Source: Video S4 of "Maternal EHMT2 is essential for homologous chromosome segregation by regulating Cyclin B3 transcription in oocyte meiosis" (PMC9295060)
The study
The authors delete Ehmt2 only in mouse oocytes, from the primordial follicle stage, using Gdf9-Cre (Ehmt2 GKO), and test what this does to female fertility and to oocyte meiotic maturation.

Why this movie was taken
It is one of a pair, an Ehmt2 GKO oocyte here and a control oocyte in Video S3. Germinal vesicle (GV) stage oocytes were injected with securin-mCherry mRNA and followed by confocal live imaging for about 15 h. Red is Securin-mCherry, so its brightness reports how much of the tagged Securin is present. Securin is a substrate of the APC/C, which marks it for degradation in the metaphase I to anaphase I transition. The red appears to be overlaid on a transmitted-light view. Single panel: one oocyte in the centre, black border around the image. The printed clock (h:min:s) runs from 0:00:00 to 14:49:59. No scale bar is visible in the first and last frames.

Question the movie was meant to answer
How does the Securin-mCherry signal behave over time in an oocyte lacking EHMT2 during maturation culture?

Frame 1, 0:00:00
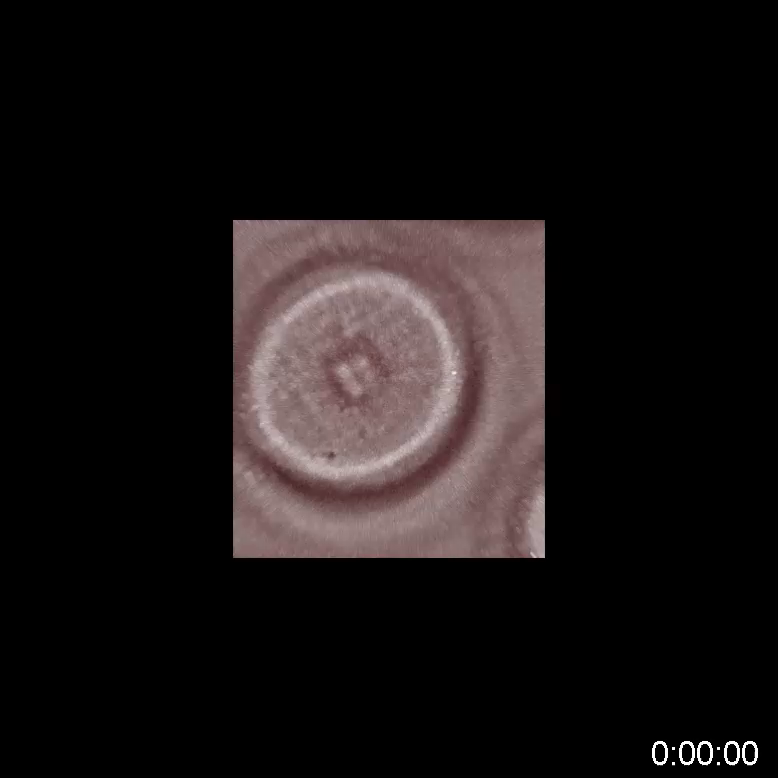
This is a fully grown mouse oocyte lacking EHMT2, filmed to see whether it can build up Securin and then destroy it on schedule in meiosis I. Normally a GV oocyte is held in prophase I by high cAMP and low CDK1 activity. Once released, CDK1–cyclin B1 rises, the germinal vesicle breaks down, and a spindle gathers the bivalents over several hours and moves toward the cortex. Securin meanwhile holds separase inactive, so cohesin keeps homologues joined. APC/C-CDC20 then marks Securin and cyclin B1 for degradation. In mouse oocytes removal of surplus Securin starts in late prometaphase, while checkpoint signalling is still detectable, about two hours before separase becomes active [PMC8280194]. Full clearance frees separase, which cuts arm cohesin, and the first polar body is extruded. The injected mRNA makes Securin-mCherry, whose level reflects translation minus APC/C-driven destruction.

At the start the oocyte is a single round cell with no polar body, so it has not completed meiosis I. A darker, irregular zone with paler lobes lies near its centre, probably the nuclear region, but no crisp nuclear envelope or single round nucleolus is resolved, so I cannot tell an intact GV from one breaking down. Securin-mCherry is not clearly above the tint outside the cell, which suggests little tagged protein has accumulated yet, and gives a low baseline for what follows.

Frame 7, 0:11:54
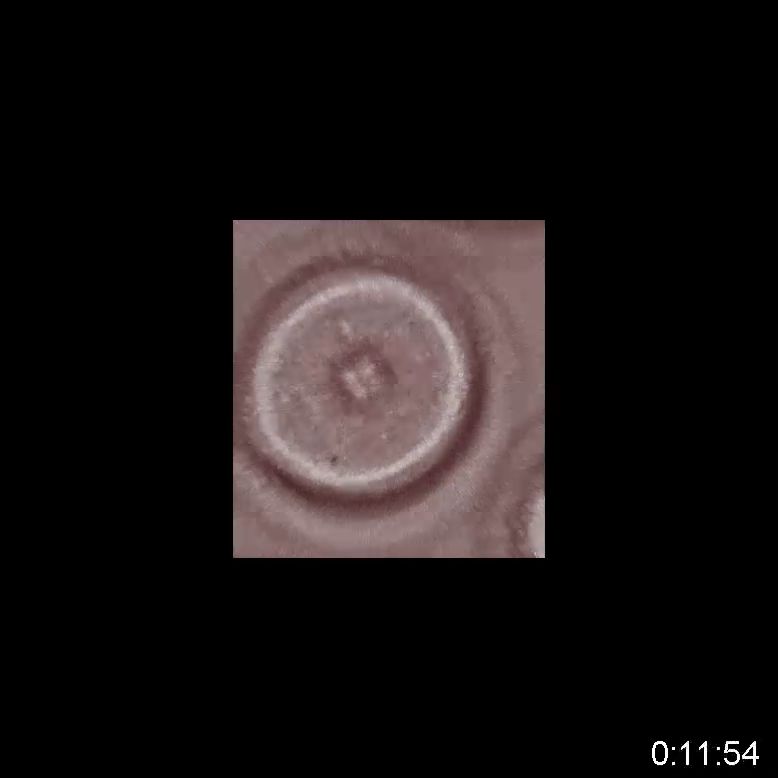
The oocyte stays in early meiosis I, or still before it, over these twelve minutes: it remains one round cell with no polar body, and Securin-mCherry does not rise clearly above the surrounding tint. This is expected if translation of the injected mRNA is adding tagged protein slowly; in wild-type mouse oocytes Securin typically builds up over hours before APC/C-CDC20 destroys it. A low signal this early therefore says nothing yet about whether loss of EHMT2 affects that balance.

The central darker zone persists, but its pale lobes look less separate and the granules around it have a different arrangement. Cytoplasmic streaming and organelle movement driven by actin and microtubules could do this, but so could a slight turn or focus change, since the whole cell has shifted a little. I would not read it as germinal vesicle breakdown or spindle assembly, because neither an envelope nor chromosomes are resolved.

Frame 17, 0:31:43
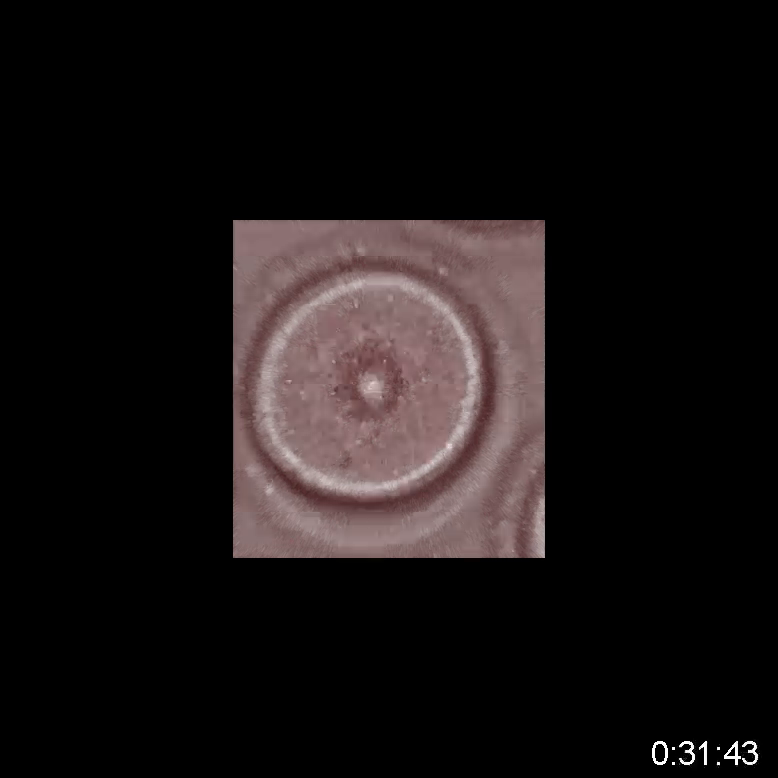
The oocyte is still before homologue separation, and its centre now looks more organised: the pale lobes have given way to one compact, roundish body inside a darker zone rimmed with granules. If the oocyte is about 75 µm across, typical for mouse, the body is roughly 7 µm and the zone 20–25 µm. Those sizes would suit a nucleolus inside a germinal vesicle with organelles gathered around it. Early after breakdown, mitochondria and other organelles also cluster around the condensing chromosomes, so I cannot exclude that stage. The change came partly with a shift in focus or position, as neighbouring structures changed too, so a different optical section may explain much of it.

Securin-mCherry has begun to accumulate: over these twenty minutes the cytoplasm has moved just above the medium, by a small but consistent step. The injected mRNA is being translated faster than its product is destroyed, and nothing indicates net APC/C-driven destruction.

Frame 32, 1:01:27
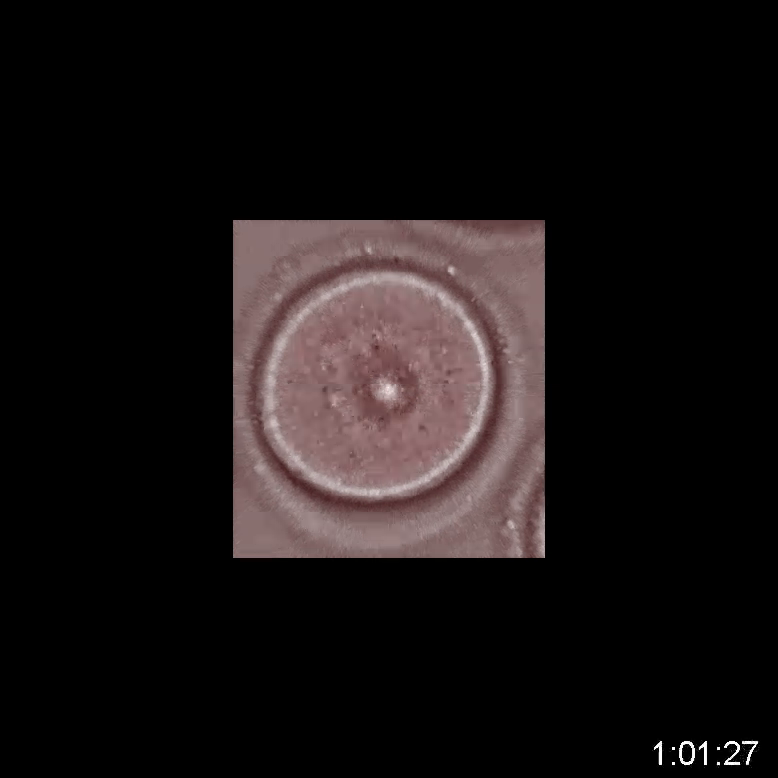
The oocyte still holds a single central compartment and has not divided. The roundish body and the darker zone around it have persisted for half an hour, so they are a lasting structure and not a chance arrangement of granules. This modestly favours a nucleolus inside a germinal vesicle, since the nucleolus normally disperses around breakdown, but an envelope is still not resolved. The body now looks more compact and bright, and its surround narrower. Because the cell's rim has also sharpened, a focus change could explain this, so I would not call it nucleolar shrinkage or breakdown.

Securin-mCherry is now clearly accumulating: its excess over the surrounding medium has about doubled in this half hour, because translation of the injected mRNA is outpacing degradation. The tint over the nuclear region cannot separate nuclear Securin from dark transmitted-light contrast. No fall suggests APC/C-driven destruction, and a rising signal this early says nothing yet about an effect of EHMT2 loss.

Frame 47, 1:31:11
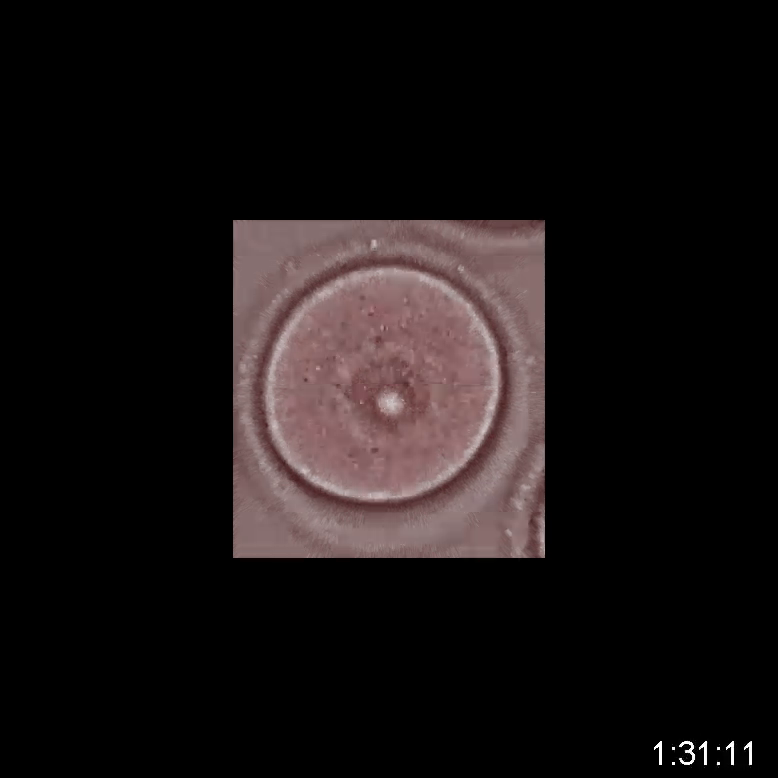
The oocyte keeps accumulating Securin-mCherry: its cytoplasm is now distinctly stronger than the surrounding medium, its excess about half as large again as at 1:01, with most of that gain made by about 1:21. Translation of the injected mRNA is therefore outpacing degradation. Low APC/C activity toward Securin would help, but synthesis alone could explain the gain, and the paired control oocyte gains at a similar pace, so no effect of EHMT2 loss shows here.

The round central body persists and has shifted about 4 µm relative to the cell's outline (assuming a 75 µm oocyte), so it now sits off-centre in its darker, granule-edged zone. A nucleolus moving within an intact germinal vesicle would fit, as would cytoplasmic forces jostling the nucleus, although a tilt or focus change could contribute. Its persistence for an hour further favours a nucleolus, but no envelope is resolved. I see no breakdown, spindle or polar body, so the oocyte probably remains in prophase I arrest.

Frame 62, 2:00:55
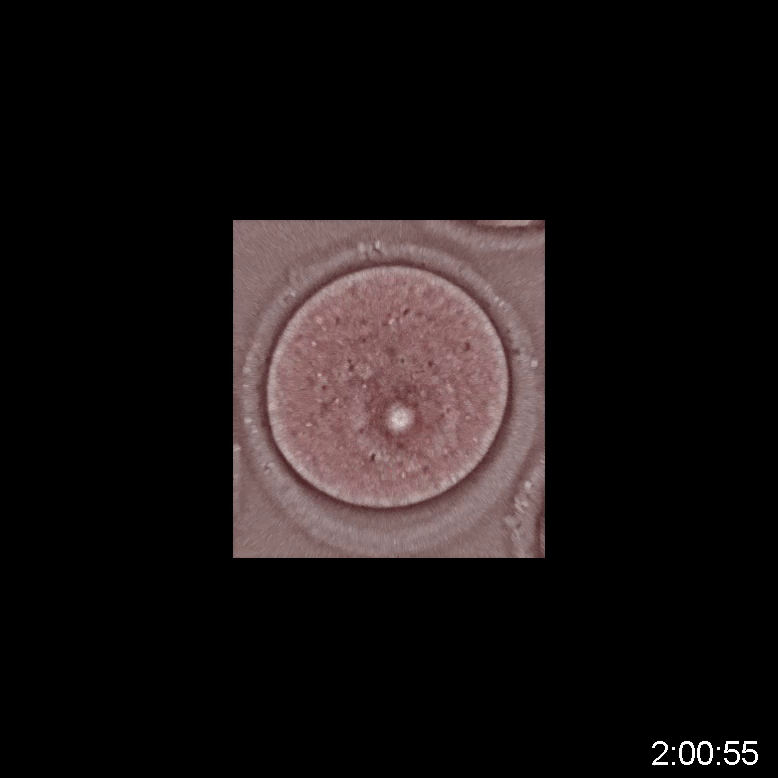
The oocyte is still undivided and holding its Securin-mCherry: the cytoplasm stays well above the medium, and any further gain is no larger than the variation between images. Synthesis still at least matches degradation, with no sign of APC/C-driven loss.

The main change is inside. The round body has drifted steadily about 5 µm further in the same direction, to roughly 11 µm from the cell's centre if the oocyte is 75 µm across. Its darker surround now hugs it more closely, and the granule-lined edge has faded. A nucleolus drifting within a germinal vesicle, or the whole nucleus being pushed by actin-driven cytoplasmic forces, would both fit; the sustained direction argues against random jostling, but a slow roll of the oocyte could also contribute.

The fading edge could be the nuclear envelope starting to give way, yet a focus change would look similar. Because the body, probably a nucleolus, remains compact, breakdown is not established.

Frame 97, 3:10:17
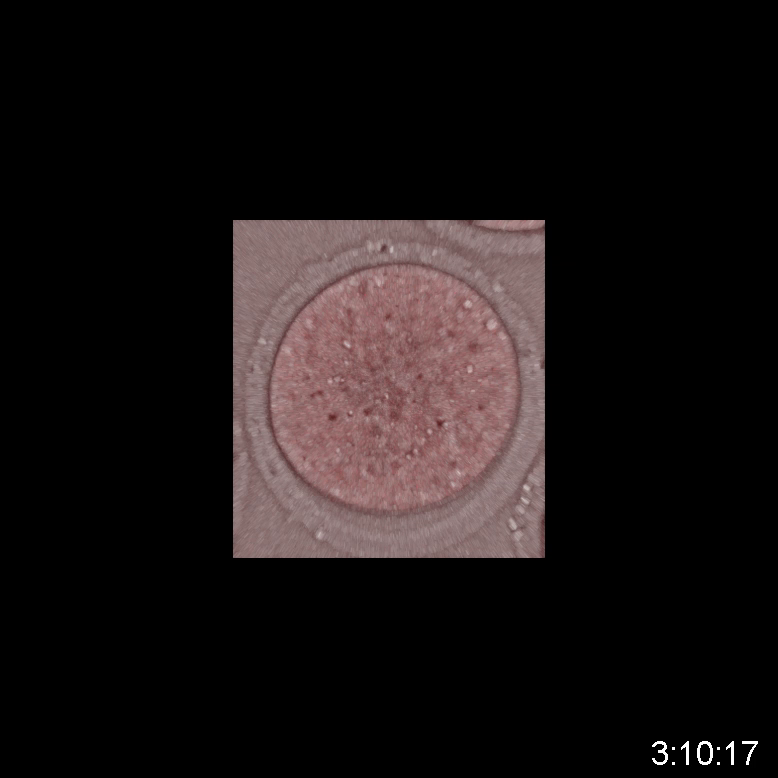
The oocyte has very probably resumed meiosis and undergone germinal vesicle breakdown. The compact body I took for the nucleolus stopped drifting soon after 2:00 and stayed distinct until about 2:48; by 2:50, within a single ten-minute imaging step, it was gone, and it has not returned. The cell's rim and the granules in the cytoplasm look much the same before and after, so a focus shift is unlikely to explain the loss. In mouse oocytes, rising CDK1–cyclin B1 activity drives nucleolar disassembly and lamin phosphorylation, which would explain so abrupt a change.

Loss of EHMT2 thus did not prevent this oocyte from entering meiosis I. A vague, granular darker area remains near the centre, perhaps organelles gathering around condensing chromosomes, but no spindle is resolved. Securin-mCherry has strengthened further across the cytoplasm, so synthesis still exceeds destruction.

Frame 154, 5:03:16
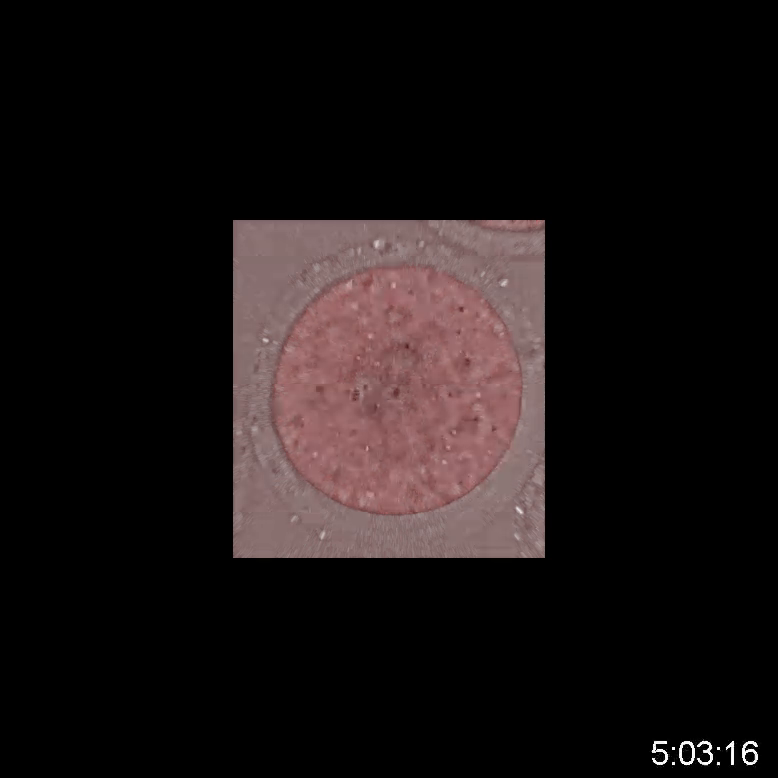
The oocyte is now in prometaphase I and is still stockpiling Securin. Securin-mCherry has risen gradually across the whole cytoplasm while the surrounding medium has barely changed, so the tagged protein is still being made faster than it is destroyed. With no drop and no polar body, APC/C-CDC20 has evidently not begun net clearance of Securin, and separase is presumably still restrained. About two hours after probable breakdown, this is what a normal mouse oocyte would also do, since Securin destruction usually starts several hours later; it does not yet show a defect from EHMT2 loss.

The nucleolus-like body has stayed absent for two hours, which strengthens the case for germinal vesicle breakdown. A darker, granular zone persists near the centre, roughly 20–25 µm across if the oocyte is 75 µm wide. Organelles clustering around chromosomes and a forming spindle would fit, but neither is resolved. The zone shows no sustained move toward the cortex, and its changing texture partly reflects drifting focus.

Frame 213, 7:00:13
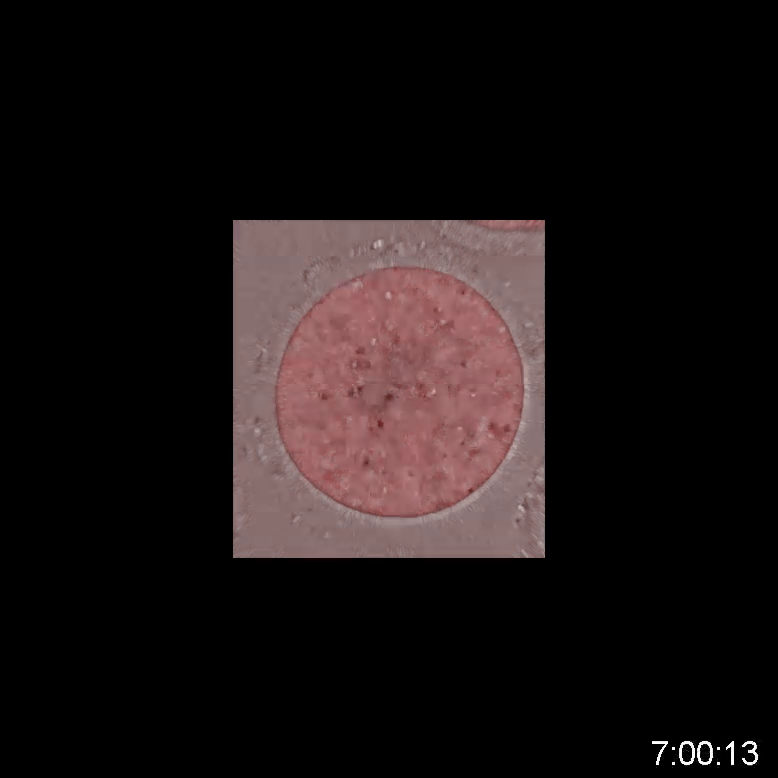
The oocyte is still in meiosis I before anaphase and is still stockpiling Securin. Securin-mCherry climbs across the cytoplasm as fast as in the previous two hours, its excess over the medium growing by nearly a third, so synthesis still clearly outruns destruction. The paired control oocyte stands at a similar level at this clock time, so nothing here marks out EHMT2 loss. With no polar body or furrow, homologues have presumably not separated. At about four hours after probable germinal vesicle breakdown, wild-type mouse oocytes are usually still assembling the spindle and correcting kinetochore attachments.

A zone near the centre holds less Securin-mCherry than the cytoplasm around it, and from about 6:00 it often looks elongated, roughly 18 by 8 µm if the oocyte is 75 µm across. A spindle could have this shape, but in other work Securin is enriched on the meiosis I spindle [PMC8358270], and the middle of the control oocyte is not Securin-poor. A cluster of organelles that excludes the protein is therefore at least as likely; no chromosomes are resolved. The zone makes no approach to the cortex.

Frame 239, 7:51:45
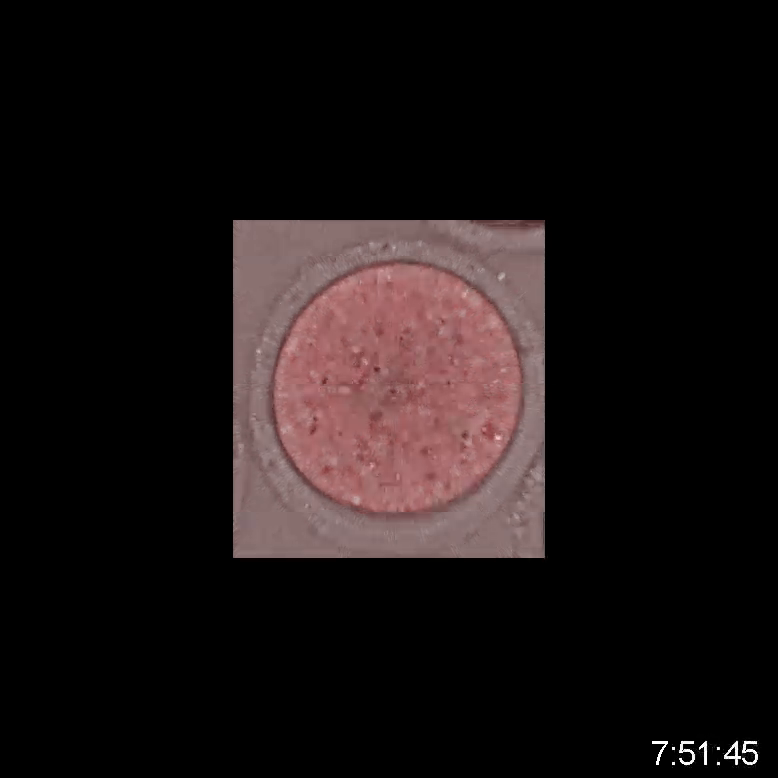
The oocyte is still in meiosis I before anaphase, about five hours after probable germinal vesicle breakdown, and is still adding Securin. Securin-mCherry rises further throughout the cytoplasm, its excess over the medium growing by about an eighth since 7:00. The focal plane moved over the same period, bringing the zona pellucida's outline into view and brightening the image, so the exact size of the gain is uncertain, but its pace continues that of the hours before. APC/C-CDC20 has evidently not begun to outpace synthesis, which would fit a spindle checkpoint still active while kinetochore attachments are corrected. In wild-type mouse oocytes Securin loss often comes later than this, and the paired control shows none yet, so no delay can be assigned to EHMT2 loss.

The central Securin-poor zone persists, clearest around 7:08–7:33 and fainter afterwards as focus changes. It is often drawn out along an oblique axis. A spindle region or a cluster of organelles would both fit, and it stays near the centre. Neither a furrow nor a polar body is visible.

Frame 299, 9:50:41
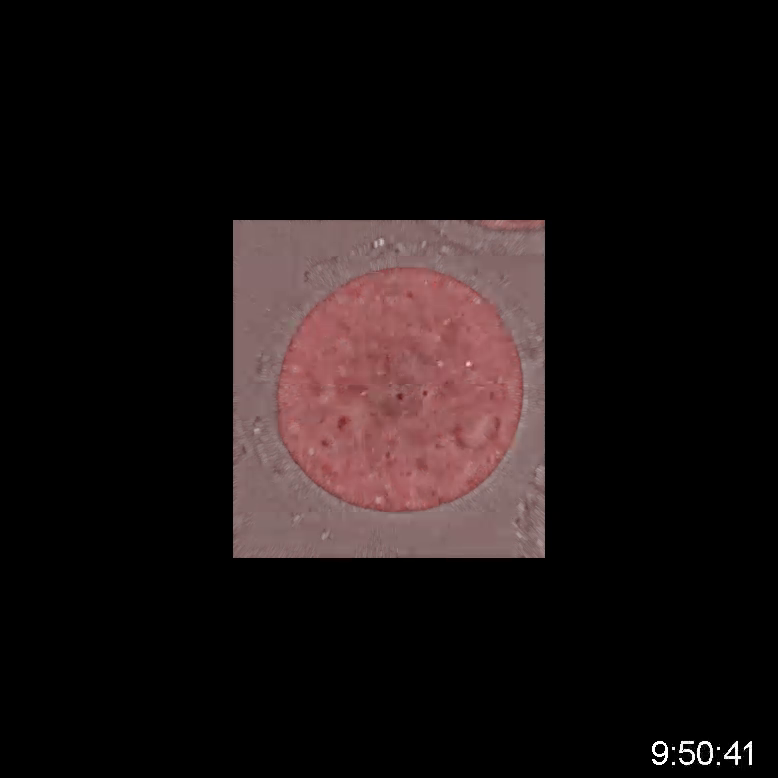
The oocyte is still in meiosis I before anaphase, about seven hours after probable germinal vesicle breakdown, and has not begun net destruction of Securin. Securin-mCherry kept rising until about 8:50, by roughly a tenth, and then levelled off. Synthesis and turnover have come close to balance, but APC/C-CDC20 is not outpacing synthesis, probably because the spindle checkpoint remains active. Published wild-type mouse oocytes reach peak Securin 6–7 hours after release from arrest and then lose it [PMC8358270], but the paired control oocyte here has not begun to lose its Securin either, so no delay from EHMT2 loss is shown. The control did level off earlier, from about 7:50, and lower relative to its medium, which may reflect more Securin turnover or different expression of the tag.

The Securin-poor central zone, either a spindle region or clustered organelles, persists within a few micrometres of the cell's centre. From about 9:11 a pale oval edged with granules, roughly 13 by 10 µm if the oocyte is 75 µm across, appears near one side. A vacuole, an organelle aggregate or a newly focused plane could explain it. It lies inside an unbroken cell outline, so it is not a polar body.

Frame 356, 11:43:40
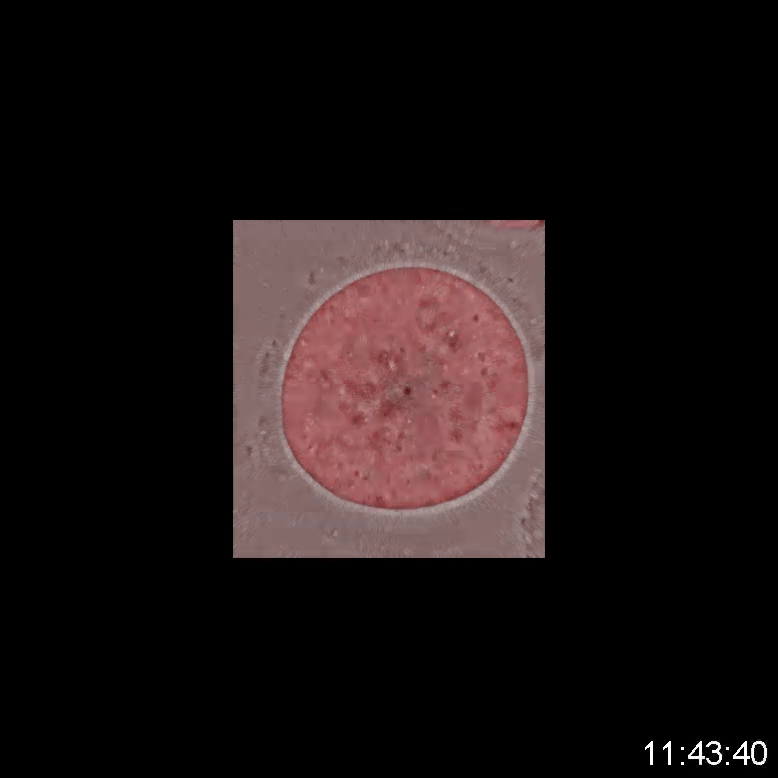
The oocyte is still held before anaphase I, about nine hours after probable germinal vesicle breakdown, with its Securin not undergoing net destruction. Securin-mCherry stays flat at its high level throughout the cytoplasm, and neither a furrow nor a polar body appears. Elsewhere, mouse oocytes usually extrude the polar body about eight hours after breakdown [PMC12436617]. The paired control oocyte, however, is also still undivided with its Securin intact at this clock time, so culture under these conditions seems slow, and a prolonged metaphase I cannot yet be laid to EHMT2 loss. Persistent checkpoint signalling from poorly attached kinetochores, slow maturation or a high dose of tagged Securin could each hold the signal up.

The Securin-poor central zone remains in place, with granules around it and a small dark spot, of unknown identity, beside it. If it marks the spindle, migration within this plane has not occurred, though migration along the viewing axis would be missed; if it is clustered organelles, it says little about the spindle. The cell's outline is becoming very slightly oval. The pale oval faded after about 10:28, so it was transient or left focus.

